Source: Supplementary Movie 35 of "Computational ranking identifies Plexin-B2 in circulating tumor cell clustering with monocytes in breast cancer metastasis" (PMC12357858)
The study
The authors study proteins that may affect whether breast tumour cells travel singly or in groups. One is PLXNB2 (Plexin-B2), a single-pass transmembrane protein. They remove or reduce it in tumour cells and film the cells in culture.

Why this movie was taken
It is one of three linked clustering-assay movies: control cells and two PLXNB2 knockout pools. This one is knockout pool 1 (KO1), made with CRISPR/Cas9 and sorted for absence of surface PLXNB2, without picking single clones. The cells are most likely the human triple-negative line MDA-MB-231, in which the paper describes these pools. In this assay, 20,000 trypsinised tumour cells are plated as single cells in a 96-well plate with a non-adhesive PolyHema coating and imaged in an IncuCyte. Green is tumour-cell fluorescence, probably the Luc2-eGFP label, though the knockout virus also carried GFP; it marks cells and does not report PLXNB2. Single panel, 8 frames; no clock is printed and the frame interval is not given. Scale bar 300 µm; field 1.70 x 1.27 mm.

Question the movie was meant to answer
How are tumour cells without PLXNB2 arranged in suspension, and does this change over time?

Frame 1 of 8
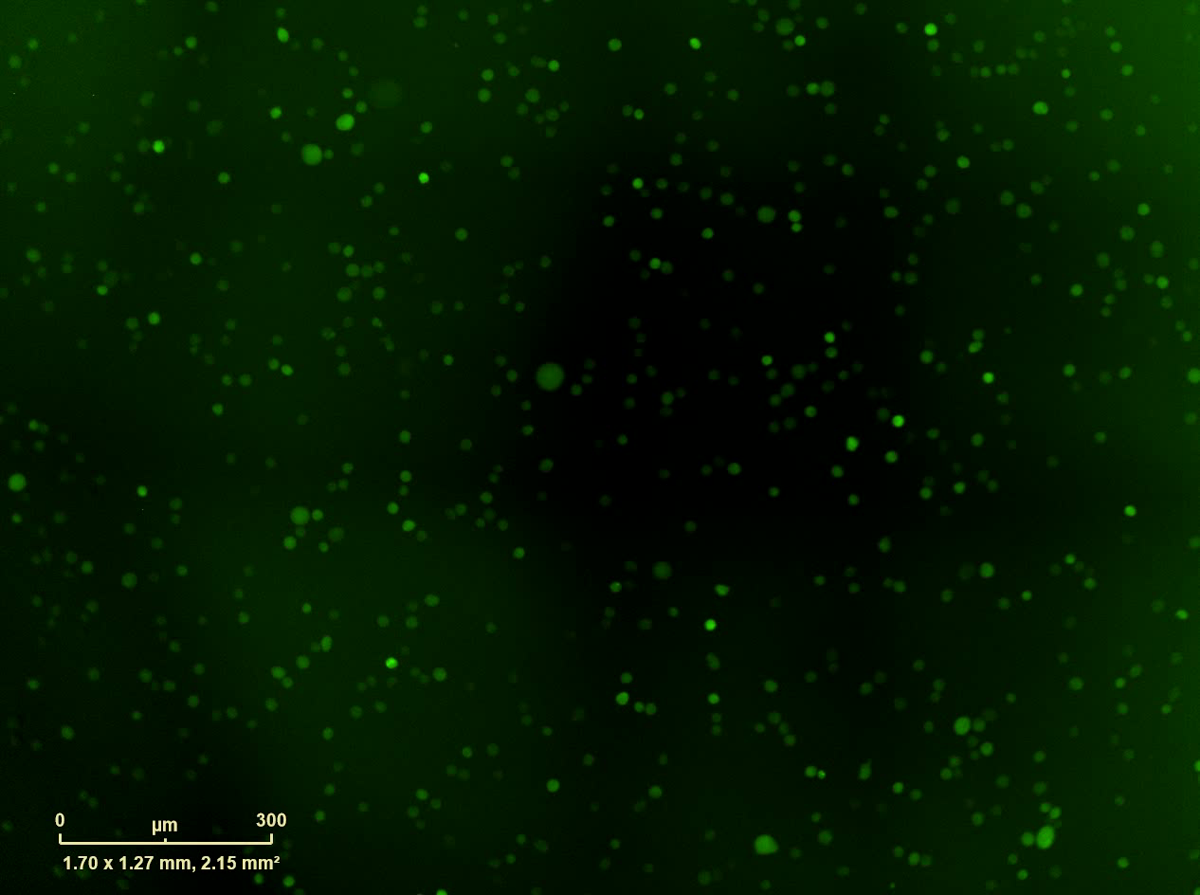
These are breast tumour cells, most likely MDA-MB-231, from a pool that lacks surface PLXNB2, freshly separated by trypsin and placed over PolyHema, which denies integrins a surface to grip. A carcinoma cell in this position can bind only to other cells. In suspension cultures generally, cells first meet by settling, drifting and weak crawling, then hold on through adhesion molecules such as cadherins or CD44, some of which trypsin clips and the cell must replace; actomyosin contraction then compacts the group. MDA-MB-231 has little E-cadherin, so its clusters depend on other contacts. Plexin-B2, a semaphorin receptor that signals to small GTPases and the cytoskeleton, could support either the adhesion or the contraction, and the assay asks how far clustering proceeds without it.

At this starting point the population is essentially dispersed: several hundred rounded cells, mostly about 15 µm across, lie separately with no protrusions or spreading, as expected without attachment. Some sit in pairs or short rows, which may be chance neighbours, incomplete dissociation or recent division. A few bodies reach about 40 µm with a smooth outline, probably giant polyploid cells rather than clusters. Brightness varies from cell to cell, reflecting uneven GFP expression and focal height, not PLXNB2 level.

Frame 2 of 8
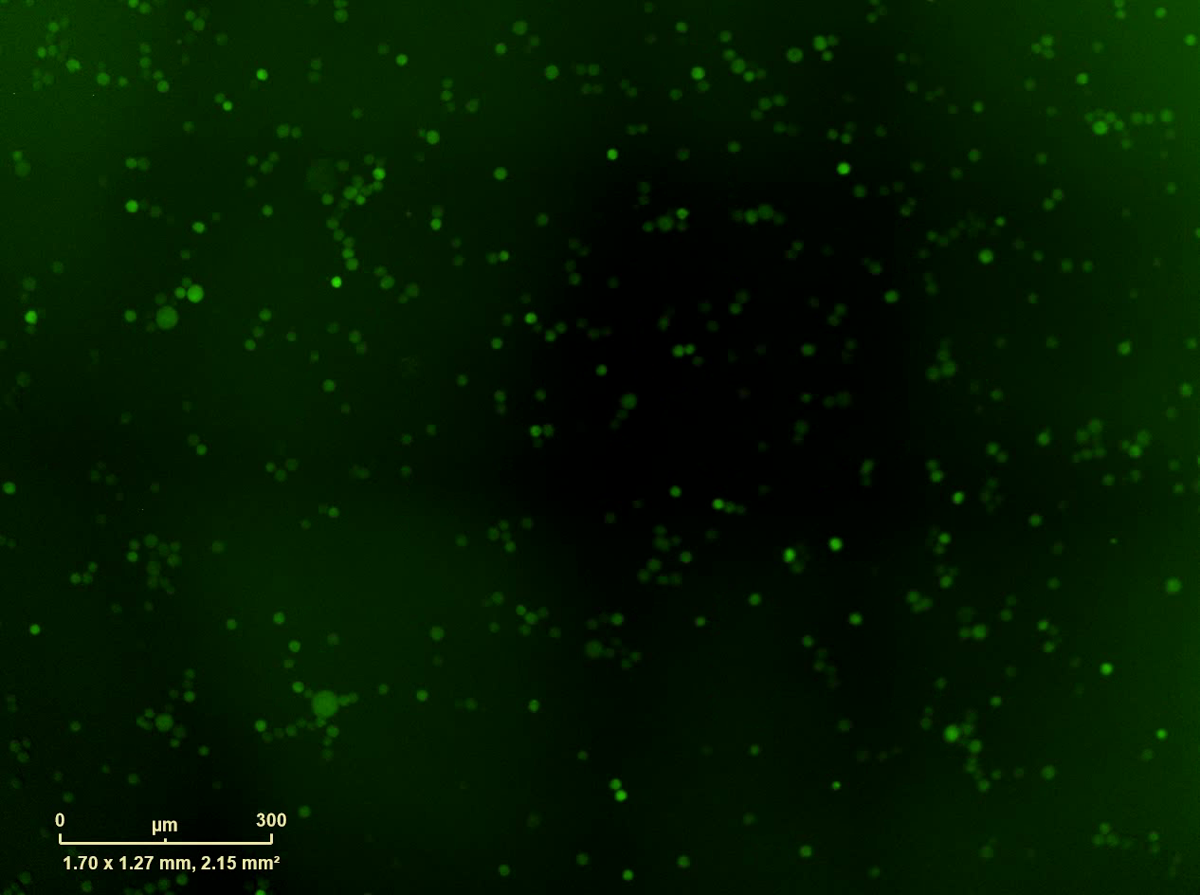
The knockout cells are now being brought together: much of the even scatter has given way to pairs, short chains and loose patches of about three to a dozen cells, with emptier ground between them. Passive transport probably drives most of these encounters. Several giant cells on one side of the well can be tentatively matched between frames by size and spacing, and all appear shifted in roughly the same direction by hundreds of micrometres, which suggests medium flow or settling rather than crawling. The largest now has small cells gathered around it.

Nearly every cell in these groups keeps its own round outline, touching neighbours at points or lying just apart. Cells lacking surface PLXNB2 can therefore still meet, but no group has flattened its contacts or compacted. Weak adhesion, incomplete recovery from trypsin or simply an early time could each explain this, and some neighbours may not be bound at all. This movie alone cannot assign the looseness to PLXNB2 loss.

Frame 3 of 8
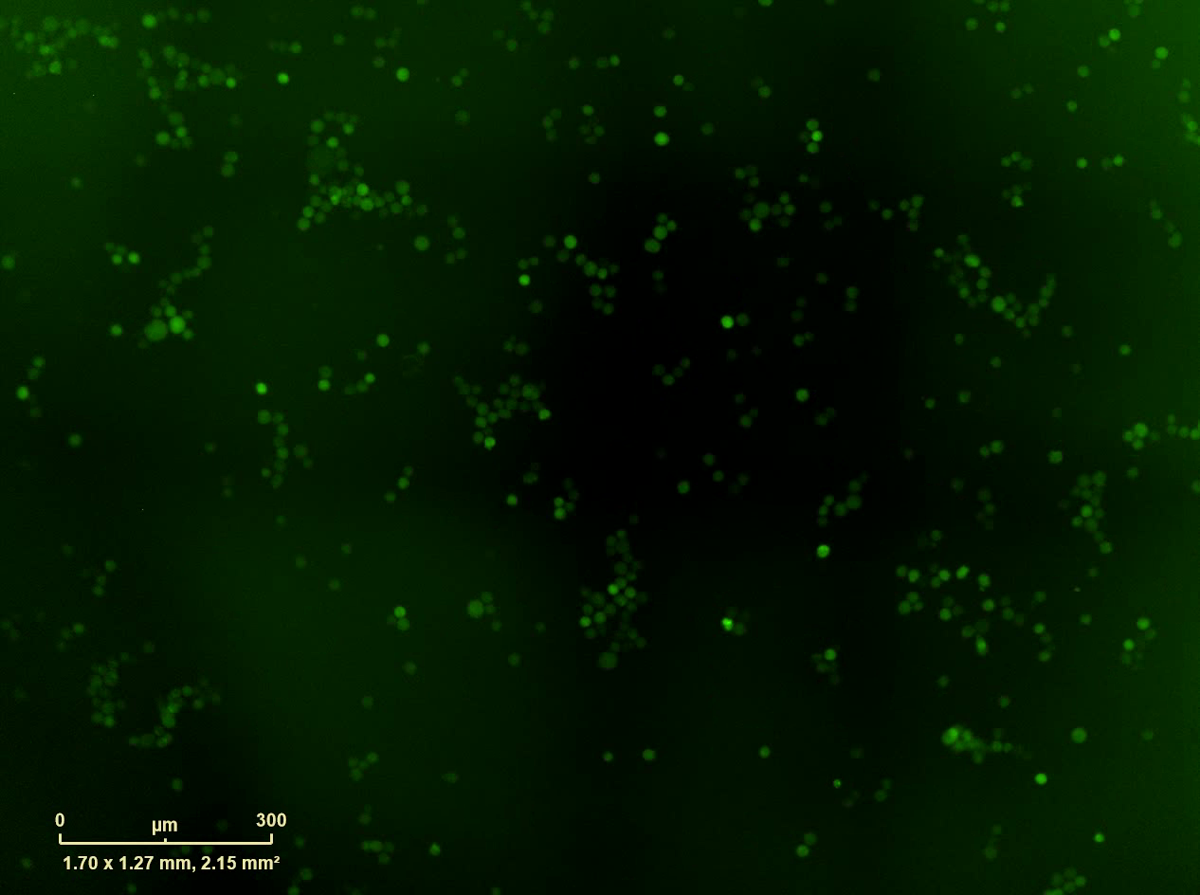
The knockout cells keep aggregating, and small groups and strays now gather into open chains, arcs and branched patches of roughly 15 to 30 cells, some more than 150 µm long, leaving fewer loners and wider bare ground. A giant cell and its bright neighbour, slightly apart before, now touch, and the group around a large dim cell has grown. These landmarks moved only tens of micrometres while other cells shifted farther in different directions, so local convergence, rather than one uniform drift, probably drove this step. The largest giant cell can no longer be identified, for reasons the frames do not show.

Such growth makes chance neighbours a weaker explanation, so some real adhesion without surface PLXNB2 is likely. Yet cells stay round and distinguishable, mostly side by side. Branched shapes are expected when cells stick where they first meet and rearrange little; weak contacts or low contractile pull could both produce this, and compaction may simply come later.

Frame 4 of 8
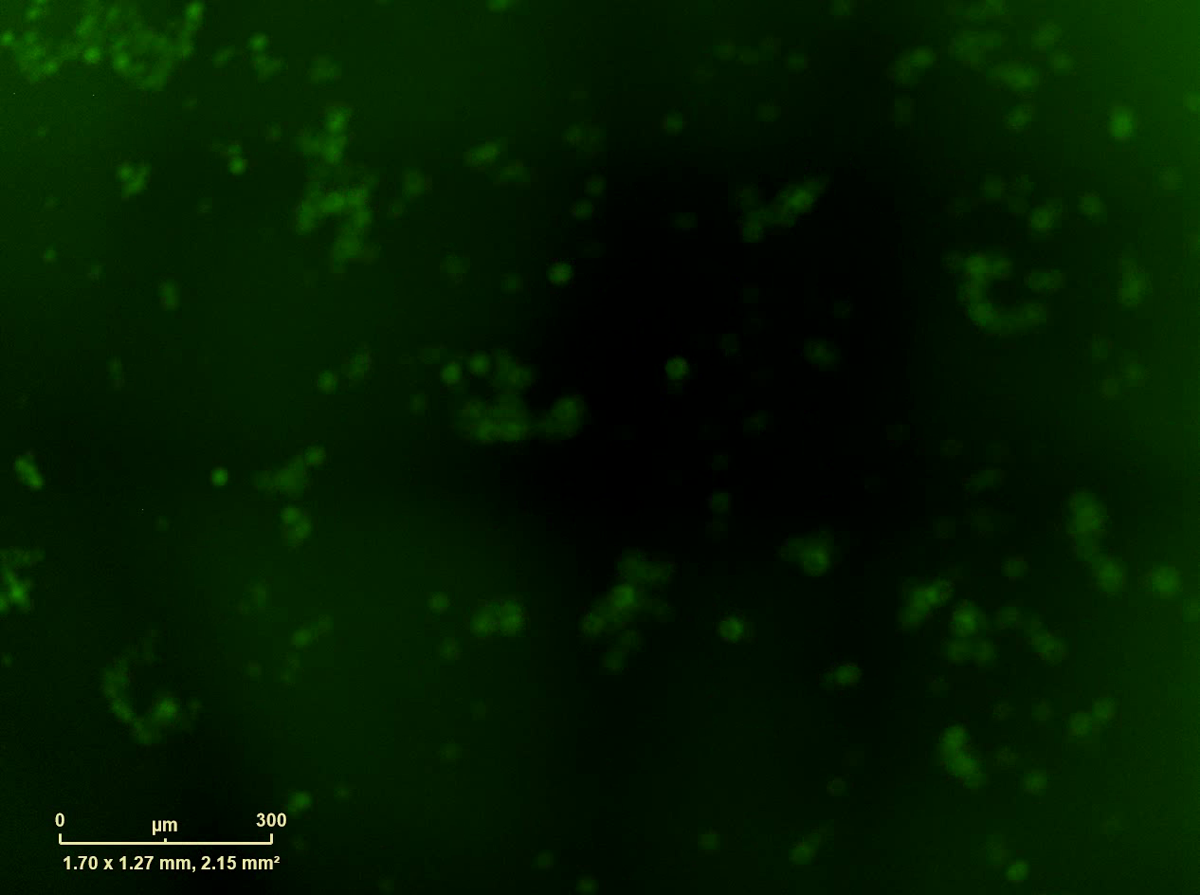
The knockout cells are joining into fewer, larger groups: separate objects fall from about 180 to about 110, with blur matched between the frames. The two clumps near the scale bar, divided by a small gap before, now form one continuous horseshoe. The central group has grown from about 150 to nearly 250 µm by gaining neighbours and an end lump. A broad patch about 300 µm across has built up at one corner, probably by merger of the groups gathering there and arrivals from outside the field. The arc on the opposite side persists near its earlier position. This strengthens the case for real adhesion without surface PLXNB2, since unbound neighbours would probably have scattered.

Other groups have rearranged rather than uniformly shrunk: the side arm of the large branched group no longer reaches outward, yet the group is slightly longer overall, while the arc has curled into a shorter span and the loose scatter in the opposite lower part of the field now forms several short lumps. Folding and capture of neighbours explain this without any inward pull by actomyosin. Because the whole field is defocused, vanished cell outlines cannot be read as flattened contacts or denser packing, nor missing dim or giant cells as death. The surviving hollows and arms show that the groups have not become spheres.

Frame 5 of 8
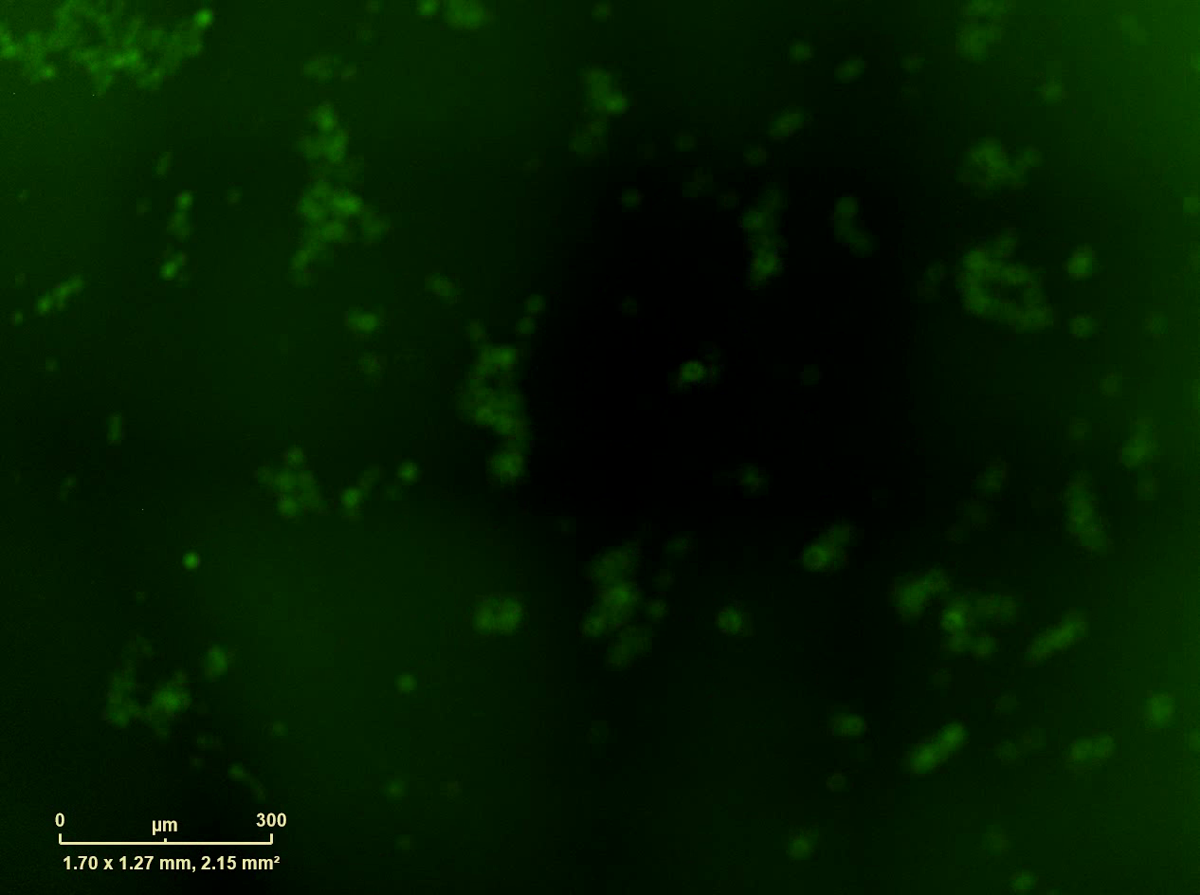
The knockout aggregates now behave as connected bodies that turn and refold while staying together. The central group, previously lying crosswise with a lump at one end, appears to have swung through a steep angle, keeping a similar length of nearly 200 µm and an end lump. Several smaller elongated groups also lie at new angles. Swinging without scattering supports real cell–cell adhesion without surface PLXNB2 and little grip on the PolyHema; medium movement probably supplies the torque, though internal rearrangement could contribute.

The arc opposite the scale bar has become a nearly closed loop about 130 µm across, probably because its arms met or nearby cells bridged the gap. The horseshoe near the scale bar has drawn into two unequal lumps, and neighbouring groups on the opposite lower side now seem joined. Yet the loop keeps its hollow and many outlines remain ragged, so adhesion and folding still outpace any compaction into spheres. Softened focus still hides how tight individual contacts are.

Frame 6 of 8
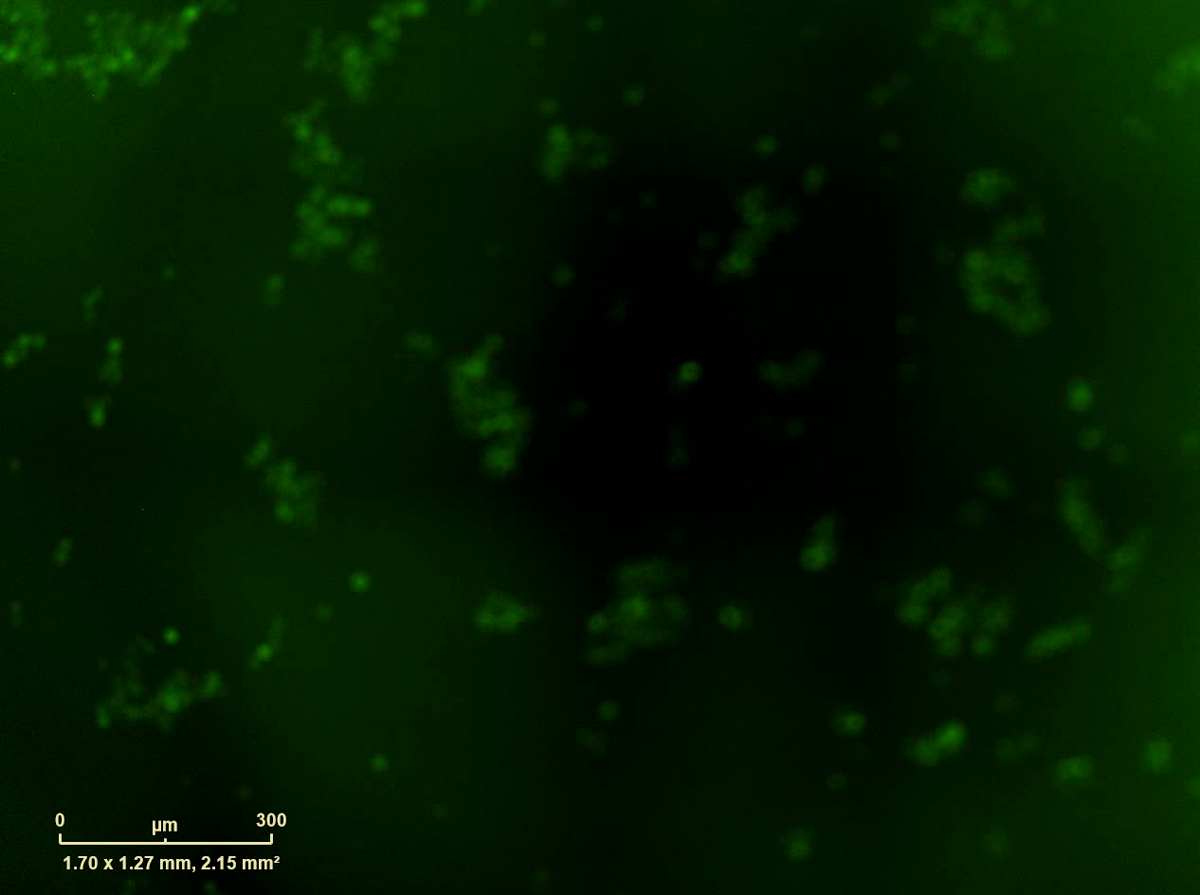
The knockout aggregates still merge by gathering neighbours, but they do not tighten. Small units across the upper field and on the scale-bar side seem to drift 100–200 µm in roughly one direction, and short chains keep their form, while the larger groups and several small ones elsewhere hardly move. Medium flow best explains this. The larger groups have probably settled, so drifting cells can be carried into them.

Near the loop, a separate group has dropped closer and cells now nearly bridge the gap. The lower-middle group has turned from an elongated cluster with loose outliers into a broader patch about 150 µm across, probably by taking in neighbours and folding. The central group keeps its length and end lump, so its connections endure.

Near the scale bar, the two lumps now form one ragged row, so their earlier drawing-in was refolding rather than lasting compaction. The loop remains hollow and other groups show gaps, consistent with adhesion outpacing contraction, though only the control could link that to PLXNB2 loss.

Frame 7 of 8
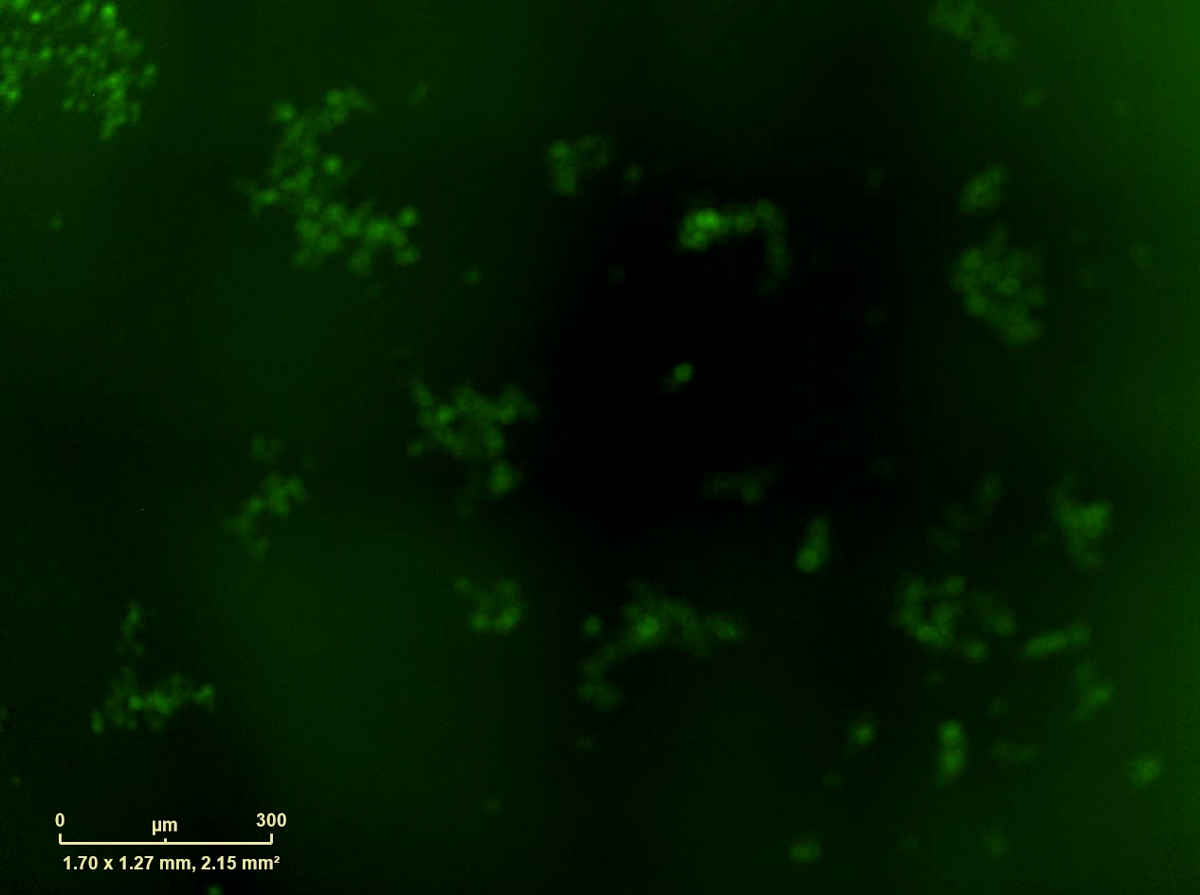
The knockout aggregates are still merging and refolding, but contacts that bring cells together do not hold them in a fixed shape. Two neighbouring lumps near the corner patch now form one branched group roughly 300 µm long. Above the central single unit, a dim elongated group has become a bent chain about 180 µm across with a much brighter lump at one end, probably a brighter clump that has just arrived, since the nearby unit did not brighten to match. The lower-middle group has unfolded into arms, one apparently reaching the formerly separate cell beside it. Many strays and small units on the scale-bar side have left their places, through capture or drift out of view.

The central group has opened from a dense elongated body into a broader, gapped patch with short arms, while its end lump stays nearby, so the endurance noted earlier applies to connection, not shape. Such reopening fits contacts loose enough to roll or give way under flow. Conversely, the loop's hollow has largely filled, probably by inward folding or captured cells.

Slightly sharper focus resolves rounded cells within the corner patch and branched group, so much of their earlier dense look was probably blur. Cells without PLXNB2 thus cluster without compacting, but the companion control aggregates are just as gapped and made of round cells, so the looseness cannot be put down to PLXNB2 loss.

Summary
Tumour cells lacking surface PLXNB2, denied a surface to grip, can bind only to each other. Settling and medium flow probably bring them together, and remaining adhesion molecules hold them. No clock is printed and the interval is unknown, so times are frame numbers; frame 8 only repeats frame 7.

In frame 1 about 500 round cells were mostly separate and spaced no closer than chance. By frame 2 they formed pairs, chains and loose patches, and by frame 3 branched groups, mostly of roughly 15–30 cells. In frames 4–5 groups became fewer and larger, folded and turned as connected bodies, and an arc nearly closed into a loop. In frames 6–7 they kept merging, including a branched group about 300 µm long and a bent chain with a bright lump. Shape stayed changeable: the central group opened into a gapped patch while the loop largely filled. None became a smooth sphere. Blur from frame 4 hides contact tightness. The companion control cells do not form spheres either, so this open packing appears to be how these cells cluster in this assay rather than a mark of PLXNB2 loss.

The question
Partly answered. Cells without surface PLXNB2 begin almost entirely single (frame 1), but gather into small loose groups (frame 2), open chains and branches (frame 3), then fewer, larger aggregates that turn and refold while connected (frames 4–7). Surface PLXNB2 is therefore not strictly required for clustering. The companion movies suggest that what differs is final size. The control ends with aggregates up to about 460 µm across in the field, some cut by its edge, and an area-weighted mean size near 28,000 µm² with blur matched; both knockout pools end near 10,400 µm². This is one field per condition with an unknown interval, and the control pulled ahead only in its last frames: at frame 6 its aggregates were no larger than these. Replicates on a known time base are needed to establish a slower or smaller response. Defocus and drift across the field edge also make single-cell counts unreliable.

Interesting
1. Branched, hollow aggregates refold without rounding, in the control as well as here. In stem cells, losing Plexin-B2 lowers contractility and weakens aggregate compaction and resistance to shear (PMC8517024); MDA-MB-231 cells lack E-cadherin, and hyaluronan helps their clusters withstand shear (PMC12881594). Here low tension could be common to both genotypes, with PLXNB2 affecting how firmly colliding groups stay joined. Open shapes are clear; the cause is uncertain. Test: apply graded shear to control and knockout aggregates, with actin and phospho-myosin labels in confocal stacks.

2. Giant cells occur in the starting population, and some sit within early groups (frames 1–3). Similar large cells appear in the control, so they are not specific to the knockout. They could be polyploid cells that seed clusters, or simply large targets that meet neighbours often. Confidence is moderate for large cells, low for seeding. Test: stain DNA, then sort giant cells and mix them with differently labelled normal cells.

3. Some small units near the field centre barely move from frame 4 to 6 while others drift; one appears to be reached by a neighbouring group's arm in frame 7. They may be settled, locally attached through coating defects, or poor joiners. Confidence is low. Test: image frequently, tap the plate, stain focal adhesions, and recheck surface PLXNB2 in non-joiners.

